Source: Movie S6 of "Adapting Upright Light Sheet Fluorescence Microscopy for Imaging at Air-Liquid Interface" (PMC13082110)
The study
The authors build a device that holds a pocket of air inside the medium bath of an upright light sheet microscope, so that samples needing air can be filmed live. They try it on mouse salivary gland explants, human epidermal cultures and the brains of living adult Drosophila.

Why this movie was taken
It is the long-term fly example. A 3-5 day old adult is held with its body in air and the back of its head opened so that the brain can be imaged from the medium side, at ambient conditions. Pdf-RFP labels the small lateral ventral neurons (sLNvs); their dorsal terminals are shown. Astrocyte-like glia carry mIFP (UAS-mIFP), but the movie is described as showing only the sLNv terminals. Single panel, maximum intensity projection of lattice light sheet stacks, with dark signal on a light background; deconvolved, registered within stacks and corrected for 3D drift. 101 time points, 363.5 s (about 6 min) apart; printed clock 0 to 606 min. Scale bar 5 µm.

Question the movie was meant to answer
What, if anything, happens to the shape of the sLNv dorsal terminals in one living fly over about ten hours?

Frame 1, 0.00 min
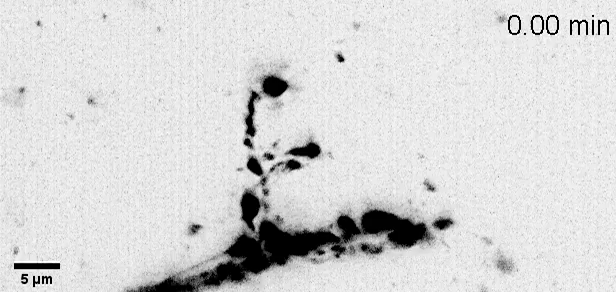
The small lateral ventral neurons, pacemakers of the fly's circadian clock, are shown here at their output end. About four per hemisphere send axons together into the dorsal protocerebrum, where they branch into varicosities that release the neuropeptide PDF and also make synapses, passing timing signals to other clock neurons and downstream circuits. The RFP is driven by the Pdf promoter and fills the cytoplasm, so it reports the shape of filled neurites rather than peptide release. In live explanted brains this reporter misses most thin filopodia that a membrane marker shows (PMC13561074), so the finest protrusions may be invisible here.

In fixed brains, these terminals are more spread in the early day and simpler at night, and this rhythm needs clocks in both the neurons and the glia (PMC5694478). Those studies compare different flies; this one follows a single arbor. The time of day at clock zero is not given, so I cannot assign a phase.

At the start the arbor is intact and branched. A thick axon bundle enters and continues as a dense arm of large, merged varicosities, while a slender branch leaves it at a steep angle, forks into side twigs and ends in a swollen bouton. Below the fork the branch already shows two strands, an outer one with a large bead and a finer beaded one that the lower side twig joins. Swelling from injury is possible, but one frame cannot show it.

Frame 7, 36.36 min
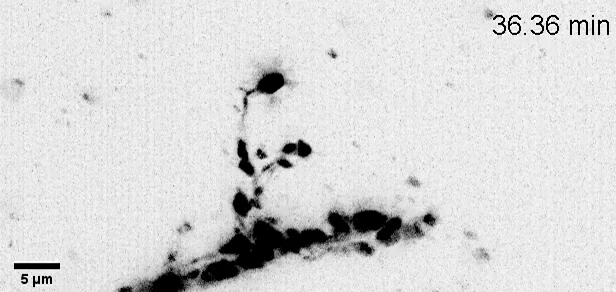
The sLNv terminals keep their branching plan but move their contents around within it, over minutes rather than hours. In the steep branch, the beaded stretch below the end bouton gathers into a compact bead by about 30 min. Six minutes later that bead is gone, only a faint thread remains there, and the small bead just above the side-twig fork has become larger and longer. Cytoplasm has probably flowed or been carried along the neurite toward the main bundle, perhaps with organelles. Bleaching alone would not enlarge a bead as its neighbour empties.

On the upper side twig, one teardrop varicosity resolves into two beads by 24 min, and varicosities in the main arm also stand further apart. Microtubule transport, cortical actomyosin and membrane tension could all reshape boutons this way. Osmotic or surgical stress can also bead axons, so this may not be normal plasticity. The end bouton persists, and no branch is clearly lost.

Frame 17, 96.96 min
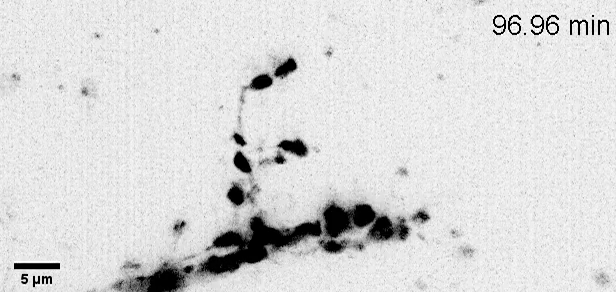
The steep sLNv branch now remodels mostly at its tip, as material shuttles along the neurite in compact packets, and one packet can be followed outward. The swelling that had joined the small bead above the fork at 36 min is a separate bead midway up the thread at 42, lies at the bend beside the end bouton at 48 and is gone by 54, probably absorbed by the bouton. That is about 5 µm in 12 min, away from the bundle, so my earlier one-way flow toward it was too simple. Once the packet has left, the two beads present beside the fork from the start remain.

The bend refills at 61 min, the thread below is thickly filled at 67 and thin again by 79, then a bead lies midway at 85 and is gone by 91. Traffic probably runs both ways, though six-minute sampling does not always show which bead became which.

The end bouton stretches by 67 min and by 97 is two beads, the outer about 2 µm beyond the old centre. Local extension, perhaps fed by arriving cytoplasm, fits best. Its fringe, possibly fine filopodia or just blur, fades meanwhile. The twin beads on the upper side twig merge.

Boutons thus join and separate along a lasting scaffold, which argues against simple progressive degeneration but does not exclude stress.

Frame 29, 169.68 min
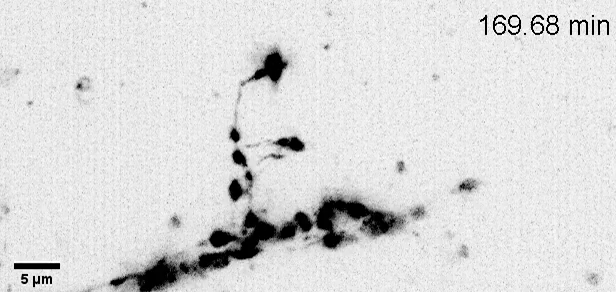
The sLNv tip redistributes its contents while a new outlying swelling fills beyond the main arm. At the tip, the outer bead has shrunk to a speck by 109 min while the inner one is enlarged. The two form a single club by 121 min, which loads its far end, swells through 145-158 min and by 170 min is a large, angular bouton with short points and a faint fringe. Its outer edge lies near the 97-min limit, about 2 µm farther from the fork than at the start, so part of the extension is kept. The neck stays thin, so cytoplasm probably comes from the merged beads plus traffic along it. The points may be actin-based protrusions, though light from a bulkier bouton could contribute to the fringe.

Beyond the main arm's last bead, a faint curved line becomes visible at 121 min, carries a bead at 145-158 and by 170 ends in a swelling centred about 6 µm out, while that last bead dims. Cytoplasm has probably moved out along a fine neurite, either newly grown or too thin to detect before.

Near the fork, the lower bead draws out a tail toward the main bundle at 145 min, and a small bead sits on that thread by 170, suggesting a packet moving out. In the main arm, outer varicosities fuse into a continuous arch while inner ones separate. The main branches persist, although stress swelling remains possible.

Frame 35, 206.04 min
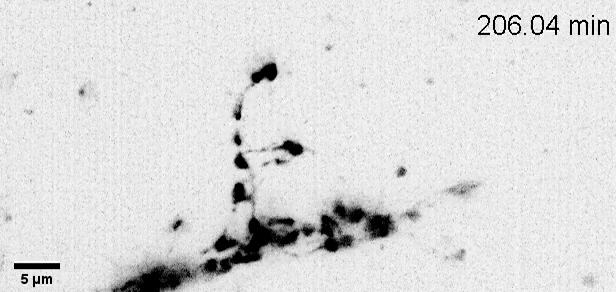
The sLNv tip now gives back some of what it stored. Its bouton stays large to about 188 min, with cytoplasm filling its base, rounds up by 194-200, then by 206 is smaller and two-lobed, while a new bead sits on the thread below the bend. A packet has probably left toward the fork, although one frame cannot show its direction. The fringe fades as the bouton shrinks, which fits retracting filopodia or simply less blur.

Below the fork, the 170-min bead is gone by 176; another appears at 200 and is gone by 206. Such packets can come and go within one sampling interval, so the direction I suggested for the earlier bead is unproven.

The swelling beyond the main arm persists through the whole interval, joined to the last bead by a faint thread, so it is a stable site on a continuous neurite rather than a passing fragment. The main arm's arch separates again into distinct varicosities. Near where the steep branch joins, a beaded process appears at 194 min, reaches out about 5 µm to a small tip bead at 200, and is a thicker, shorter bar beside the arm at 206. This may be a brief protrusion, or a pre-existing fine neurite filling and moving. The main branches persist.

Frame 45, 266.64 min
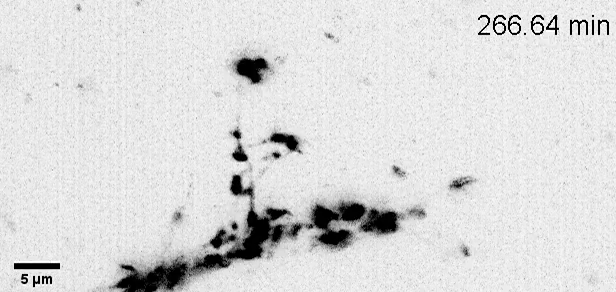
The sLNv arbor now puts out a fine new process. On the stalked bead beside the incoming bundle a small bud sits at 224-230 min, and by 255-261 a faint, straight process reaches about 4.5 µm beyond the bead, away from the bundle. Nothing was detectable along that path earlier, when the label was brighter. Outgrowth is therefore the likeliest reading, although cytoplasm could be entering a neurite too thin to detect before.

On the upper side twig a packet moves slowly enough to follow. A small bead between the twig's bouton and the fork at 218 min enlarges by 224, touches the fork bead at 236 and is gone by 242. Its centre covers about 1.1 µm in 18 min, or 0.06 µm/min. Fast transport runs at 0.6-5 µm per second and slow transport at 0.2-10 mm per day (PMC5536153); this is slower than both, so it is probably a travelling swelling of cytoplasm, perhaps squeezed along by actomyosin. The fork bead does not clearly grow.

The 206-min thread bead lies about 2 µm nearer the tip at 212 and is gone by 218, so that packet probably returned to the bouton. The tip is a cross with a long arm at 236 min, regathers by 248, then shifts about 2 µm toward the stem's line while its thread almost fades; a break cannot be excluded.

The swelling beyond the main arm persists, and main-arm varicosities consolidate into fewer, rounder bodies.

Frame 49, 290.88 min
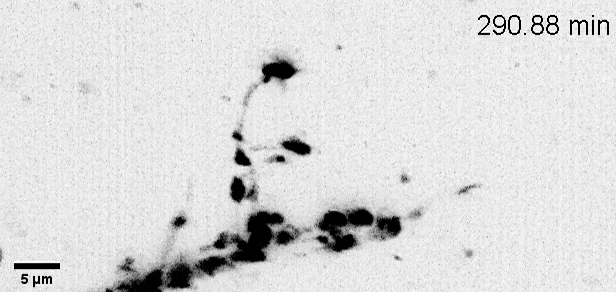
The sLNv tip bouton now travels sideways while staying attached. Its thread, which I feared might have broken, is visible again by 273 min, so the branch was intact. From 267 to 291 min the bouton moves about 2.6 µm away from the stem's line relative to the fork, undoing its earlier displacement, so whole-brain drift cannot explain it. The thread bows to follow and fills near the bouton. Tension in the neurite, actin-driven pulling or motion of surrounding neuropil and glia could all be responsible; the net result is close to where the bouton stood before 248 min.

The tip and upper side-twig boutons both look narrower at 273 and 285 min and broader between. Such synchrony suggests that blur or tissue motion contributes, so I should trust single-frame swelling in earlier notes less. A short spike on the side-twig bouton appears only in the sharper views and may be a persistent filopodium.

The new process beyond the bead beside the incoming bundle holds at about 4.7 µm and fills more strongly by 285-291 min, so it is not a transient spike. The bead at its base swells again as well, but that bead was present from the start and its size fluctuates. Beyond the main arm, the outlying swelling begins to shrink by 291 min, while its thread remains.

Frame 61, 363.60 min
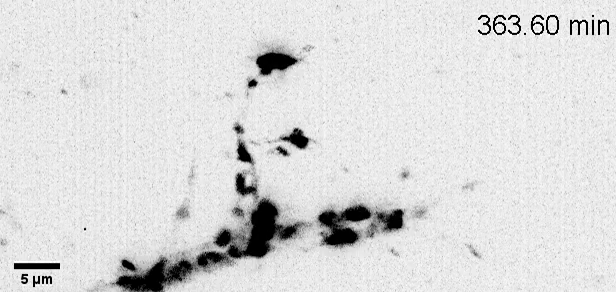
The sLNv varicosities regroup where the steep branch joins the main arm, while the fine process beside the bundle resumes growth. At 303-315 min separate lobes lie at the junction; by 327 they draw into a column that holds through 364 min and grows bulkier. Cytoplasm has probably pooled from neighbouring boutons, although boutons overlapping in projection could look similar.

The fine process stays near 5 µm until about 327 min, then its tip reaches about 6.4 µm beyond the bead by 351-364. The bead itself waxes and wanes. The swelling beyond the main arm meanwhile empties, with only a trace left by 327 min, so two fine neurites behave in opposite ways at the same time, which a global change in brightness cannot explain.

The tip's thread shows traffic in both directions. A bead near the bend at 339 min is slightly nearer the fork at 345, and by 351 it is gone while the small bead above the fork is larger. Then a bead lies midway at 358 and about 2 µm nearer the tip at 364.

At 339 min the lower side twig fills as a continuous process that runs past the fine strand to the outer bead below the fork, which stretches into a hook. Twig and strand already met at the start, so material probably moved through an existing neurite. The tip bouton keeps much of its sideways displacement while its lobes rearrange.

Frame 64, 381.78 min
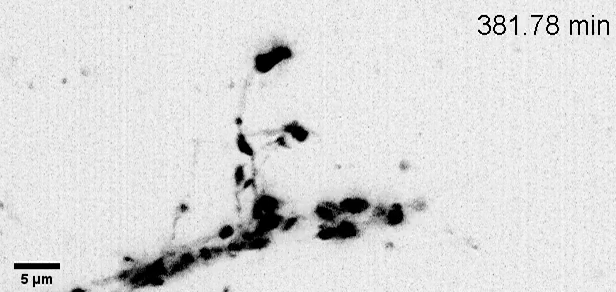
The sLNv varicosities pooled at the junction separate again, so their regrouping was reversible. The column holds at 369 min, but by 376 its lowest lobe has detached and lies along the incoming bundle, and by 382 the remainder is a rounded upper body above an oblique one. Stored cytoplasm probably redistributes between neighbours, although boutons sliding past each other in projection could also do this.

The fine process beyond the bead beside the bundle keeps lengthening, from about 6.5 µm at 364 min to about 7.7 µm by 376-382, on the same straight course. Its advance without branching or turning fits extension of a single neurite tip, or a filling front moving along a thin neurite.

Below the fork, the hook resolves into two beads. The thread from the outer bead toward the bundle stands out again beside the thread from the fork bead. Both strands were present from the start, so the steep branch probably contains at least two neurites, and some "splitting" there may have been beads on separate axons.

The tip bouton becomes smoother and two-lobed. The thread bead that had been approaching it is gone at 370 min, when the bouton has a tapered base, so it was probably absorbed. Another sits a little farther down at 376 and is gone by 382, direction unknown.

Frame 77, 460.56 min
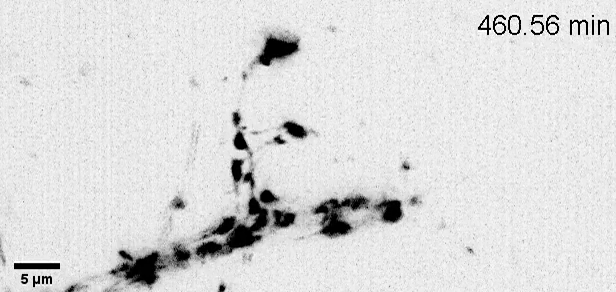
The fine sLNv process beside the bundle makes its longest steady advance. From its bead, which hangs on a stalk from the incoming bundle, the tip lies about 7.7 µm out at 388 min, 8.7 at 412, 9.2 at 436 and nearly 10 at 460, always on the same straight line. Growth of about 2 µm in 70 min is far slower than fast filopodial motion and fits a slowly extending neurite. A cytoplasmic front in an existing thin neurite, or contrast from a trachea, is possible, but a tip that advances this steadily and carries small beads favours growth.

The steep branch settles into a steadier bead pattern meanwhile. Two beads hold their places below the fork, and the outer one is plumper from 406 min on, which supports two neurites side by side. The fork bead briefly divides at 394 min, a separate bead lies at the upper twig's base at 400, and by 406 the fork has regathered.

At the junction, a rounded bouton stands clear of the column by 394 min, is crowded against its neighbours at 430-436 and 448, and is separate again but much smaller at 460. I put too much weight on pooled cytoplasm there: part of the column was probably distinct boutons pressed together or overlapping. The late shrinkage suggests it also lost content.

The tip bouton sends out thin spikes at 406 min, probably filopodia, divides into two lobes by 430-436 and is broad again by 448. Its thread fills and thins without breaking.

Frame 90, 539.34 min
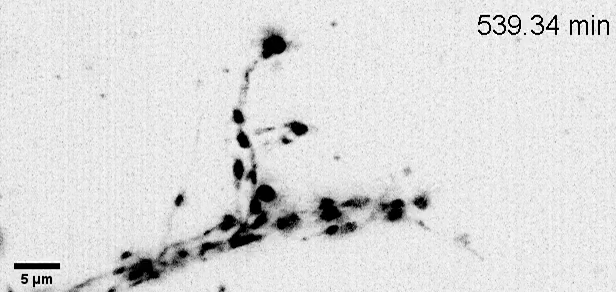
The sLNv terminals refill boutons that had looked depleted, so the late shrinkage I read as lost content at the junction was reversible. There the small rounded bouton joins its neighbour by 473 min, the pair forms a bulky mass through 515, and by 539 a round bouton stands clear again, larger than before. Cytoplasm probably moved into it during contact, although overlap in projection hides any exchange.

The fine process beside the bundle stops lengthening at about 10 µm beyond its bead by 473-485 min. It then stays at that length where visible but thins near its base, so the neurite has probably reached a resting point rather than retracted.

The tip bouton shrinks by 473 min and rounds up by 485. Its thread carries a bead at 497, is thickly filled near the bouton at 515-527, then thinner but filled farther toward the fork at 539. This suggests material leaving the tip, though direction remains unproven.

At the main arm's far end, the last bead, solid at the start and faint for hours, is solid again by 527-539 min. Refilling after such a decline cannot be bleaching. A fine line appears several micrometres beyond it; fragments lay along that path earlier, so an existing neurite filling is likelier than new growth. The steep branch's beads keep their places.

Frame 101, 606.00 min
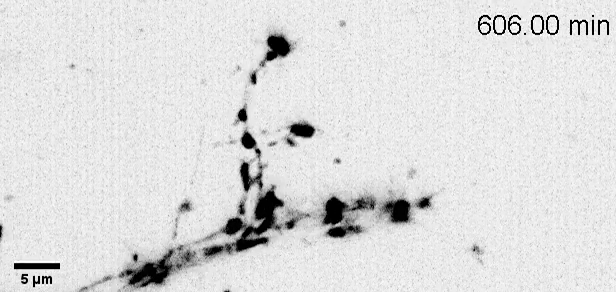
The sLNv arbor ends ten hours with its main branches intact, its boutons still remodelling and a fine process it did not visibly have at the start. That process beside the bundle still reaches about 10 µm beyond its bead at 594-606 min, so its extension has lasted over two hours. A second fine process, about 3 µm long, stands out opposite the side twigs from 594 min and may be a filopodium; a faint speck lay near there before.

The steep branch's steadier pattern does not last. Below the fork, the inner bead spreads into its thread by 551 min, the outer bead reaches across at 564, and by 606 it is slimmer, with short bridges to the inner thread. My two-independent-neurites reading is therefore less secure: the strands may be connected, or may only cross in projection.

At the junction, the round bouton merges with its neighbours at 558-564 min, stands apart from 570, and is in a jagged mass again at 606. The next main-arm bouton fades by 551 min and stays faint, a more lasting loss of content from that site.

The tip bouton curls at 594 min and is two-lobed at 606, its outer edge about 12 µm from the fork against 10 at the start.

Most bouton changes are reversible redistribution along a lasting scaffold, with slow fine-process growth added to it. One fly, without known clock phase or a control, cannot separate circadian plasticity from preparation stress.

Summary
The sLNv terminals are the output end of the fly's circadian pacemaker, where beaded axons store and release PDF. Over 606 min this arbor kept its main branches while its boutons changed shape, largely reversibly, and one fine process lengthened and stayed.

In the steep branch, beads travelled both ways along the thread: outward about 5 µm at 36-48 min, and toward the fork and back at 339-364. The tip bouton became two beads by 97 min, gathered into a large bouton by 170, shrank by 206, then swung about 2 µm toward the stem's line and back between 248 and 291. Boutons at the junction grouped from about 327 min, separated by 382, and did so again later. The main arm went from a dense chain to separated clusters with fainter links.

Beside the incoming bundle, a straight process became visible beyond a stalked bead at about 242-255 min, 4.5 µm long. It reached 6.4 µm by 364, 8.7 by 412 and 10 by 473, then held. Beyond the main arm another fine neurite filled from about 121 min, held a swelling 6 µm out from 170 to about 300, and emptied by 327.

Cytoplasm probably shifts between boutons along persistent necks, driven by transport, actomyosin or tension. Overlap in projection, blur and bleaching explain an unknown share.

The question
The terminals do change shape. Boutons swell, join, separate and shift over minutes to hours, while the main branching plan lasts: the upper twig's bouton stays about 6 µm from the fork bead throughout. Against that steady distance, the tip bouton's outer edge moves from about 10 to 12 µm from the fork, with a partial return at 212-240 min. The clearest lasting change is the fine process beside the bundle, which gained about 5.5 µm in 3.6 hours.

The movie answers the descriptive question clearly for boutons and for that process, less so for thinner protrusions. In live explanted brains, cytoplasmic Pdf-RFP misses thin filopodia that a membrane marker reveals (PMC13561074). It does not answer why the shape changes. Ten hours in one fly, without clock phase or controls, cannot separate circadian remodelling from activity, surgery or imaging stress.

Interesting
1. The fine process advanced at about 1.5 µm per hour on one straight course, while the label elsewhere dimmed. Growth is likeliest; a filling front in a very thin neurite, or trachea, remains possible. Confidence: high for the advance, moderate for growth. Test: a membrane reporter with single-cell labelling beside Pdf-RFP, filmed from known clock times in control and *per*-null flies.

2. A swelling moved about 1.1 µm along the upper side twig at 218-236 min, roughly 0.06 µm/min or 0.09 mm/day. That is below the usual range for slow axonal transport, 0.2-10 mm/day (PMC5536153), so a travelling cytoplasmic swelling is likelier than motor-driven cargo. Confidence: moderate for the movement, low for the mechanism. Test: image every few seconds with membrane, mitochondrial and dense-core vesicle markers, then inhibit myosin II.

3. The main arm became sparser, and its last bead faded for hours before refilling by 533 min. Bleaching cannot refill a bead, so content moves between sites, although bleaching and a saturated display exaggerate the net thinning. Confidence: high for the refilling, low for how much material the arm lost. Test: unsaturated volume measurements at lower light doses.

